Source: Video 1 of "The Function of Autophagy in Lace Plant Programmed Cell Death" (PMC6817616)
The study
The authors ask what autophagy does in the developmental programmed cell death (PCD) that forms holes in leaves of the lace plant (Aponogeton madagascariensis), using live imaging, electron microscopy, ATG8 immunostaining and drugs.

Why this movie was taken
To compare living cells at two positions in the cell death gradient of window stage leaves, when PCD is under way. Top row: NPCD (non-PCD) cells, which do not die during hole formation. Bottom row: LPCD (late-PCD) cells, nearly devoid of pigment and near death. Leaf pieces were stained with 30 µM acridine orange, a lysotropic dye that accumulates in acidic compartments, and filmed by confocal microscopy; no autophagy drug is mentioned. Columns: green emission (525/25 nm), red emission (595/50 nm, shown in magenta), both excited at 488 nm, and transmitted light (DIC). Real acquisition time 5 min; no clock is printed. Scale bar 15 µm.

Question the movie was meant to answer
How is acridine orange fluorescence distributed in living NPCD and LPCD cells, in each channel, and how does it behave over time?

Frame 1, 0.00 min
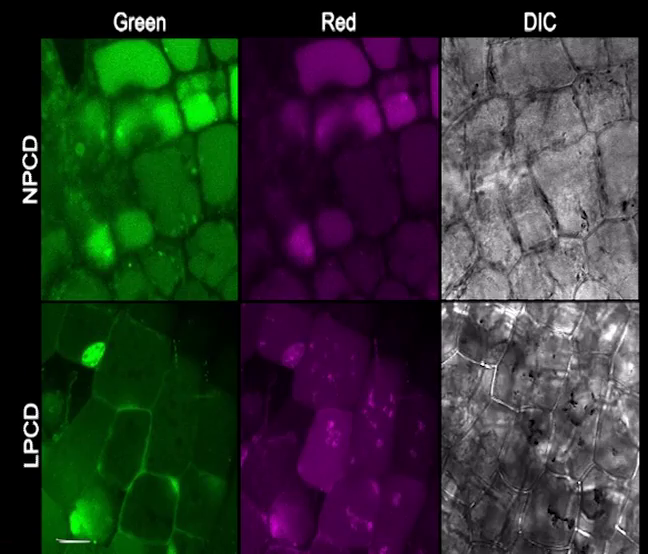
These are lace plant leaf cells at two points on the gradient of developmental death that opens the leaf's holes: NPCD cells, which will survive, and LPCD cells, close to vacuolar collapse. Each is dominated by a central vacuole, an acidic, hydrolase-rich compartment that receives autophagic cargo; in this plant tonoplast rupture precedes plasma membrane collapse by about 20 min (PMC3466136). Acridine orange crosses membranes uncharged and is trapped once protonated; dilute dye emits mainly green, while concentrated, stacked dye shifts toward red. The movie therefore probes how each cell's acidic compartments hold dye and what they contain.

Most NPCD vacuoles fill evenly in both channels, with intensity differing between neighbours; anthocyanin, which quenches vacuolar acridine orange in onion (PMC6963288), could contribute. One small, bright NPCD cell is already divided into dye-filled lobes by dark bands. Small green puncta lie near cell edges. In most LPCD cells the channels separate: green outlines the periphery, while the lumen glows red around brighter clusters, several matching dark bodies in DIC. Such clumps in dying lace plant vacuoles contain chloroplast and mitochondrial material in other work (PMC3466136). A bright oval, probably a nucleus, stains in both channels, as does one rounded cell body separated from its neighbours by a dark margin. The confined red lumens suggest intact, acidic vacuoles. Motion cannot yet be judged.

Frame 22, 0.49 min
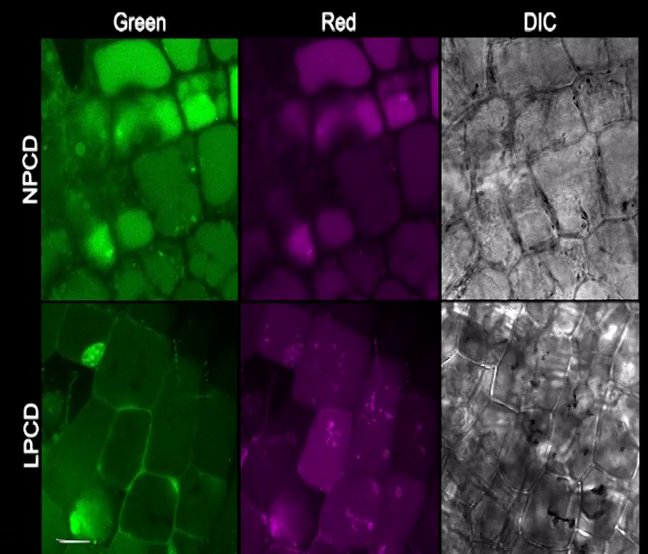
Most LPCD vacuoles still behave as closed, fluid compartments. Their aggregates shift and change outline within seconds, with no shared direction, while walls stay put, so this is not the tissue drifting. In the narrow cell a branched, threadlike red cluster gives way to a more punctate pattern, and puncta in the uppermost large cell also regroup; the brightest red cell's cluster and the chain in the lower cell barely move. Several red clusters coincide with dark clumps in DIC, which supports dense bodies that bind or concentrate dye. The jostling fits Brownian motion in vacuolar sap, as reported for organelle aggregates in dying lace plant cells (PMC3466136). Each cell keeps its diffuse red lumen, so no tonoplast rupture is visible.

The probable LPCD nucleus keeps its place and shape but loses about a fifth of its green and a quarter of its red signal, mostly within the first 0.3 min, which leaves it patchier. So fast a loss, beginning as imaging starts, probably reflects bleaching or dye unbinding and cannot be called chromatin condensation. NPCD vacuoles largely keep their dye; small green puncta in the peripheral cytoplasm shift, consistent with modest organelle movement.

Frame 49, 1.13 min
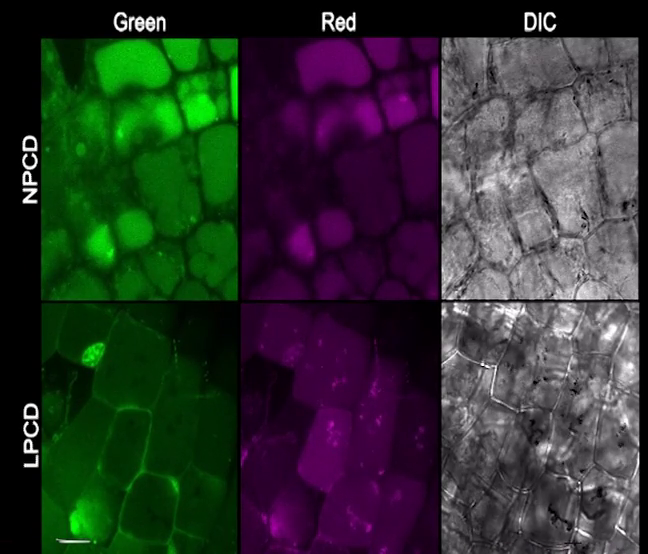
The LPCD aggregates keep regrouping inside intact vacuoles, and clumping now accompanies scattering. In the uppermost large cell, dispersed red puncta give way to a looser group in its lower half, while the chain in the neighbouring narrow cell becomes shorter clumps. Dark bodies in DIC rearrange over the same interval, but the walls stay put. The bodies therefore seem only loosely attached to one another, so the earlier break-up need not mean progressive digestion. Wandering without a shared direction still fits Brownian motion, although movement through the focal plane could mimic joining and splitting.

One LPCD cell starts to behave differently. The rounded, strongly loaded body beside the brightest red cell dims, while the dark margin around it begins to brighten in green. Its dye may be spreading beyond its first boundary, or its vacuole may be swelling into the margin; the change is still small. The other red lumens and the probable nucleus keep their places and shapes, so no cell has visibly collapsed.

The small, lobed NPCD cell keeps its dark partitions in place, probably cytoplasmic strands between vacuolar lobes, as its brightest lobe dims slightly. The paler NPCD vacuoles hold their dye steadily.

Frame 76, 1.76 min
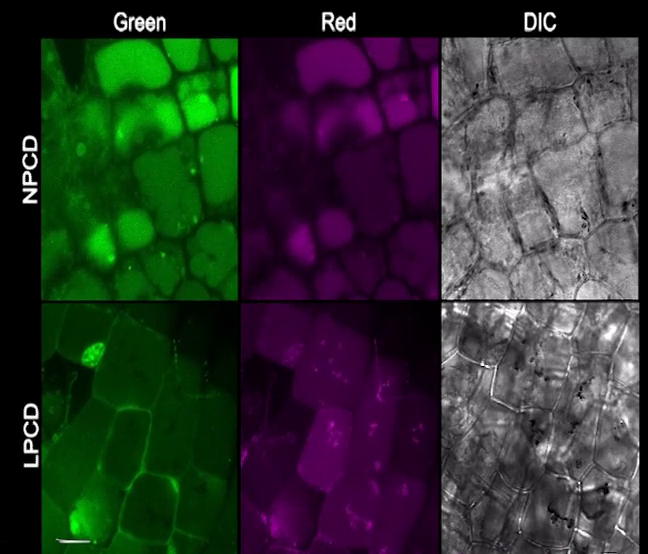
The LPCD aggregates are regrouping reversibly, with dark bodies in DIC showing no steady consumption or compaction. In the uppermost large cell, the lower group loosens and small red puncta spread higher in the vacuole, undoing the earlier clumping. In the narrow neighbouring cell, scattered clumps give way to a branched thread near the top, with compact pieces below, and dark bodies in DIC reorganise over the same seconds. Sticky particles that touch, adhere weakly and separate in fluid sap would behave this way, although focus still limits that reading. Clusters in the brightest red cell and the cell beneath it move much less; they may be larger, more crowded or tethered to the tonoplast.

The rounded LPCD cell goes on redistributing its dye: its core dims in both channels while the once-dark margin brightens, now up to the neighbouring walls. Gradual leakage from the vacuole or vacuolar swelling could both do this. The other red lumens persist without visible collapse, though they have begun to dim slightly. The paler NPCD vacuoles stay evenly loaded. A green punctum that had faded at the margin of one large cell reappears, probably an organelle carried back into focus by peripheral cytoplasm.

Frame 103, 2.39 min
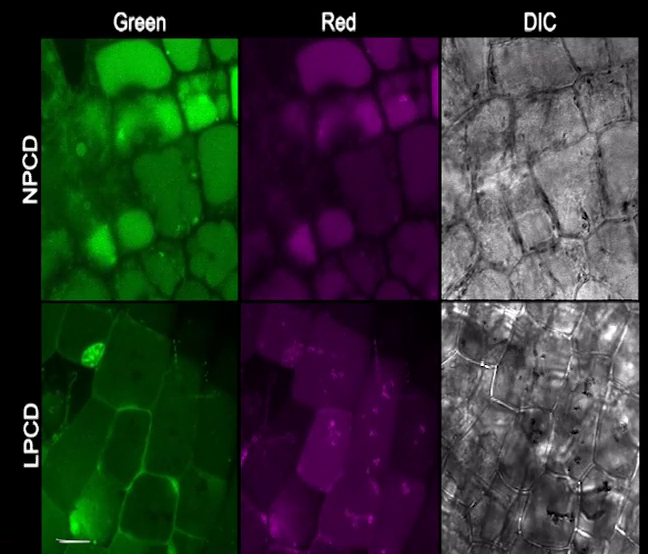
The LPCD aggregates still behave as loose, sticky particles in fluid vacuolar sap, and their mobility seems to depend on how they are assembled. In the uppermost large cell, the dispersed red puncta sort into a short row near the nucleus-bearing neighbour and a tighter cluster lower down. In the narrow neighbouring cell, the branched thread shortens into a clump while pieces below shift and branch. The larger chain in the lower cell swings by about 25° to lie crosswise without coming apart, matched by the dark chain in DIC, so its bodies must adhere to one another. The cluster in the brightest red cell largely stays put, which favours crowding or tethering there. In the rightmost cell, three puncta reduce to one bright spot and a fainter one, by contact or by leaving focus.

The rounded LPCD cell's core dims further while its margin brightens, so its dye is still spreading toward the cell's edge. The other red lumens keep their outlines and the mottled, probable nucleus persists, with no abrupt tonoplast rupture. The paler NPCD vacuoles hold their dye; the marginal green punctum dims, as expected of an organelle drifting out of focus.

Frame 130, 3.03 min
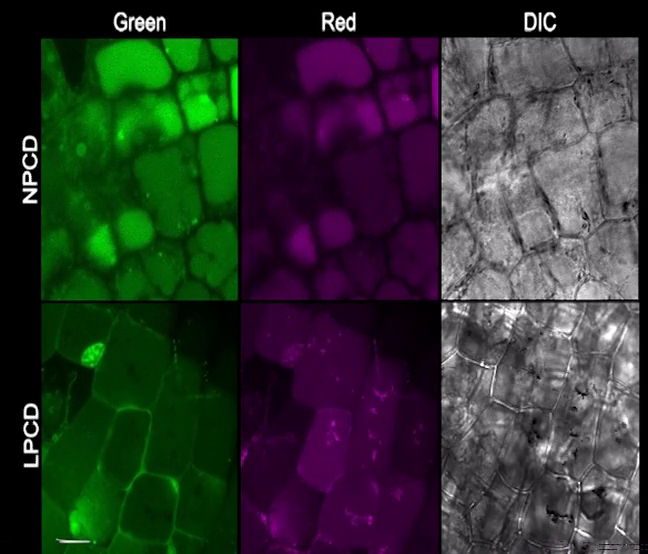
The LPCD aggregates are still trading members and shapes in fluid vacuoles, and reversal now appears in another cell. In the rightmost cell, the compact red spot gives way to several separate puncta, so its earlier tightening, whether contact or a focus effect, was not permanent fusion. The uppermost large cell loses its tight lower cluster while puncta spread through its upper part. In the narrow neighbouring cell, the upper branched thread gathers into a thicker, sideways-lying clump, and the dark body in DIC compacts with it.

The long chain in the lower cell stays crosswise, rocking by only a few degrees, as firmly linked bodies would. The cluster in the brightest red cell again hardly moves, as crowding or tethering would predict.

In the rounded LPCD cell the bright core keeps fading as its margin fills, so the original dark gap around it is now indistinct. The other red lumens and the probable nucleus persist, without abrupt tonoplast rupture. The paler NPCD vacuoles keep their dye and their outlines, while small green puncta shift or appear along their margins, probably organelles in the peripheral cytoplasm.

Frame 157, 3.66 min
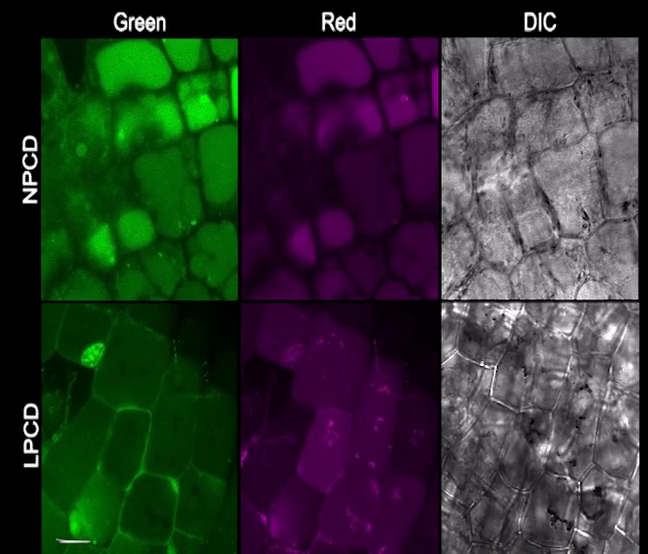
Aggregates in the LPCD vacuoles are still drifting in fluid sap, and some apparent losses now look like travel in depth. In the uppermost large cell, red puncta thin out partway through the interval, then form a loose arc near its upper border. Dark bodies lower in this cell in DIC lack a clear red match, probably because they lie outside the thin confocal slice, so red clusters alone cannot be used to count joining or digestion.

In the narrow neighbouring cell, the sideways-lying clump shrinks to a compact knot while pieces below regroup. The lower cell's chain swings back by about 20° from lying crosswise to slanting and loses red signal, perhaps partly by tilting out of the slice; its dark counterpart in DIC reorients too, so these bodies stay linked. The brightest cell's cluster again barely moves.

In the rounded LPCD cell, core dimming and margin brightening continue but slow. The other red lumens and the probable nucleus persist, without visible collapse. The paler NPCD vacuoles keep their dye, and the dark partitions of the lobed NPCD cells stay where they were.

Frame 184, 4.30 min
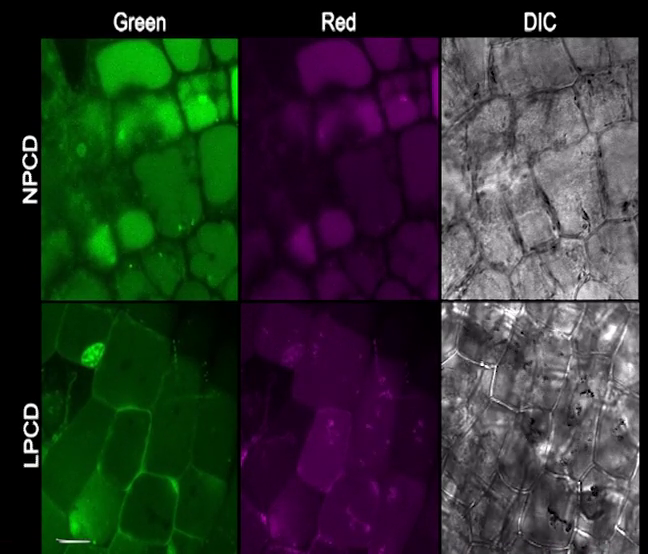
The LPCD aggregates are still regrouping by loose contact, and in the narrow cell the swing is back toward dispersal. Its compact knot opens into separate red pieces, while the dark body in DIC loosens into two irregular clusters, so the knot was probably a temporary packing of adherent bodies. In the uppermost large cell, the arc disperses, leaving a few puncta mainly beside the nucleus-bearing neighbour. In the rightmost cell, red puncta brighten as dark bodies sharpen at the matching place in DIC, as expected of material drifting into focus, though some regrouping may contribute.

The lower cell's chain keeps its slanting course in DIC even as its red signal weakens. The vacuolar lumen around it dims as well, so general bleaching or loss of stacked dye is at least as likely as a shift in depth, and digestion need not be invoked. The brightest cell's cluster stays largely in place but also fades.

The rounded LPCD cell's margin gains only a little more signal as its core dims. The other red lumens and probable nucleus persist, so there is still no abrupt vacuolar collapse. The paler NPCD vacuoles remain steadily loaded, with only minor shifts of peripheral puncta.

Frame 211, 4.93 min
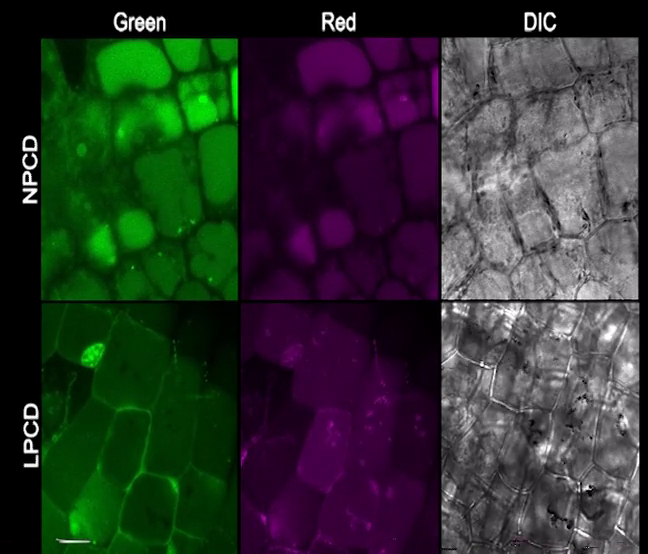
Most LPCD vacuoles near the end of the recording still closed, with their aggregates circulating and regrouping. In the narrow cell, the dark bodies gather briefly into an arched group late in the interval, then spread into a loose string of pieces. The red signal also ends as scattered fragments, so weak, reversible adhesion in fluid sap still fits. The lower cell's chain keeps its slanting course, and the brightest cell's cluster stays in place, so differences in adhesion, crowding or tethering probably persist.

Across nearly five minutes, the dark bodies show no consistent loss in DIC, but their red signal fades. The red lumens around them lose about 12–25% while their green rises by roughly 11–17%; paler NPCD vacuoles change little in either channel. Fewer stacked dye molecules, through bleaching or leakage, or a rise in vacuolar pH could cause this shift. The rounded LPCD cell has gone further: its core loses nearly a third of its green while its dark margin gains about half, so confinement there may be failing. Near-death cells can therefore hold mobile, red-emitting material in mostly closed vacuoles. No autophagic delivery is seen, and acridine orange alone cannot distinguish autophagic cargo from other dye-binding debris.

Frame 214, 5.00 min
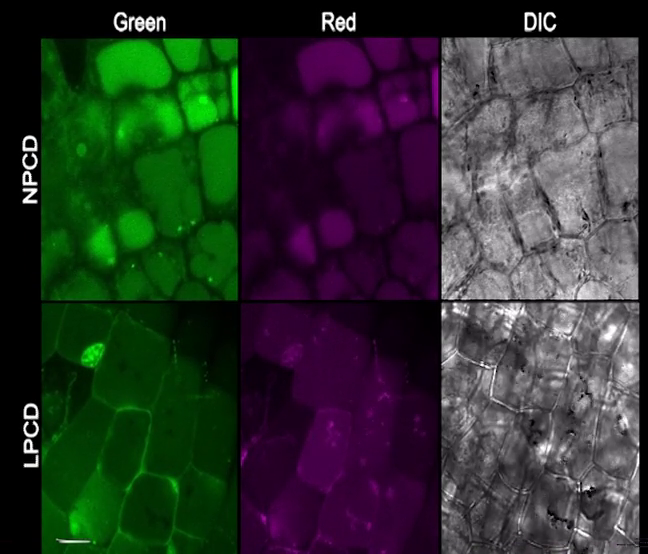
The aggregates in the narrow LPCD cell rearrange once more in fluid vacuolar sap. In DIC, its loose string of dark bodies resolves into a branched group near the top and a compact clump below, and the upper red signal draws into a small forked cluster.

The change appears as one jump because the tissue was sampled only about every 5 s, so it shows what the bodies did between two exposures and not a movement of a second or less. A body 1–2 µm across in watery sap should diffuse about 2–3 µm in that time, so shifts of this size fit Brownian motion, the behaviour reported for such aggregates in lace plant until the tonoplast ruptures (PMC3466136). Sap flow or pieces leaving focus could contribute but are not needed.

The linked chain in the lower cell and the cluster in the brightest red cell stay put, so mobility still differs between vacuoles. Continued jostling, like the retained red lumens, argues that these tonoplasts are intact. The rounded LPCD cell keeps its dim core and filled margin, the paler NPCD vacuoles are unchanged, and no LPCD vacuole abruptly collapses.

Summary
Acridine orange enters cells uncharged and is trapped by protonation in acidic compartments, chiefly the central vacuole. At 0.00 min most NPCD vacuoles fill fairly evenly in both channels, though neighbours differ in intensity. Most LPCD cells show a thin green periphery and a diffuse red lumen holding brighter aggregates, several of which match dark bodies in DIC. A probable nucleus and one rounded LPCD cell body are bright in both channels.

From 0.49 to 5.00 min the LPCD aggregates scatter, gather and reorient while the walls stay put. In the narrow cell they form a sideways-lying clump at 3.03 min, separate by 4.30 min and branch again by 5.00 min. The lower cell's chain swings by 20–25° and back without breaking up, and the brightest red cell's cluster barely moves. Weakly adherent bodies in Brownian motion would behave this way. Meanwhile the red LPCD lumens dim and their green rises, and the rounded cell's dye spreads from its core into the dark margin around it. Paler NPCD vacuoles are steady, while the brightest ones dim. No vacuole abruptly collapses.

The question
The movie answers the question clearly for distribution and partly for behaviour. At 0.00 min, NPCD dye is mainly vacuolar in both channels, with small green puncta near cell margins. In most LPCD cells green marks the periphery, red marks the lumen and aggregates, and the probable nucleus stains in both. Comparing 1.13, 3.03, 4.30 and 5.00 min shows mobile LPCD aggregates against a largely stable NPCD pattern. One optical slice sampled about every 5 s cannot follow every aggregate. The red signal supports acidic or dye-concentrating compartments but measures neither pH nor autophagy. Neither autophagic delivery nor abrupt tonoplast rupture is seen, though one cell may be losing confinement gradually.

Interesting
1. LPCD aggregates differ in mobility between neighbouring vacuoles. The lower chain moves as a unit, the narrow cell's pieces regroup and the brightest cell's cluster stays. Aggregates in dying lace plant cells contain chloroplast and mitochondrial material and jostle by Brownian motion until the tonoplast ruptures (PMC3466136), so their motion may report an intact vacuole. I am confident of the difference, less so of its cause. Fast 3D tracking with a tonoplast marker would test adhesion against tethering.

2. The rounded LPCD cell redistributes its dye. From 0.00 to 5.00 min its core loses about 29% of its green, while the dark margin gains about half. After 1.13 min the whole cell's green stays nearly constant, which favours spreading over simple bleaching. Tonoplast leakage, vacuolar swelling or slow movement in depth could explain it. I am confident of the change, unsure of its cause. Z-stacks with a tonoplast marker would separate these.

3. Most LPCD lumens lose about 12–26% of their red but gain roughly 11–17% in green, unlike the paler NPCD vacuoles. Less dye stacking or a rise in pH would do this; blue light alone can release acridine orange from animal lysosomes and shift it toward green (PMC10459729). The probable nucleus also loses about a fifth of its green, mostly within 0.3 min, probably by bleaching or dye unbinding. My confidence in the shift is high, but in its link to PCD low. Varied laser doses, unilluminated controls and ratiometric pH imaging would help.

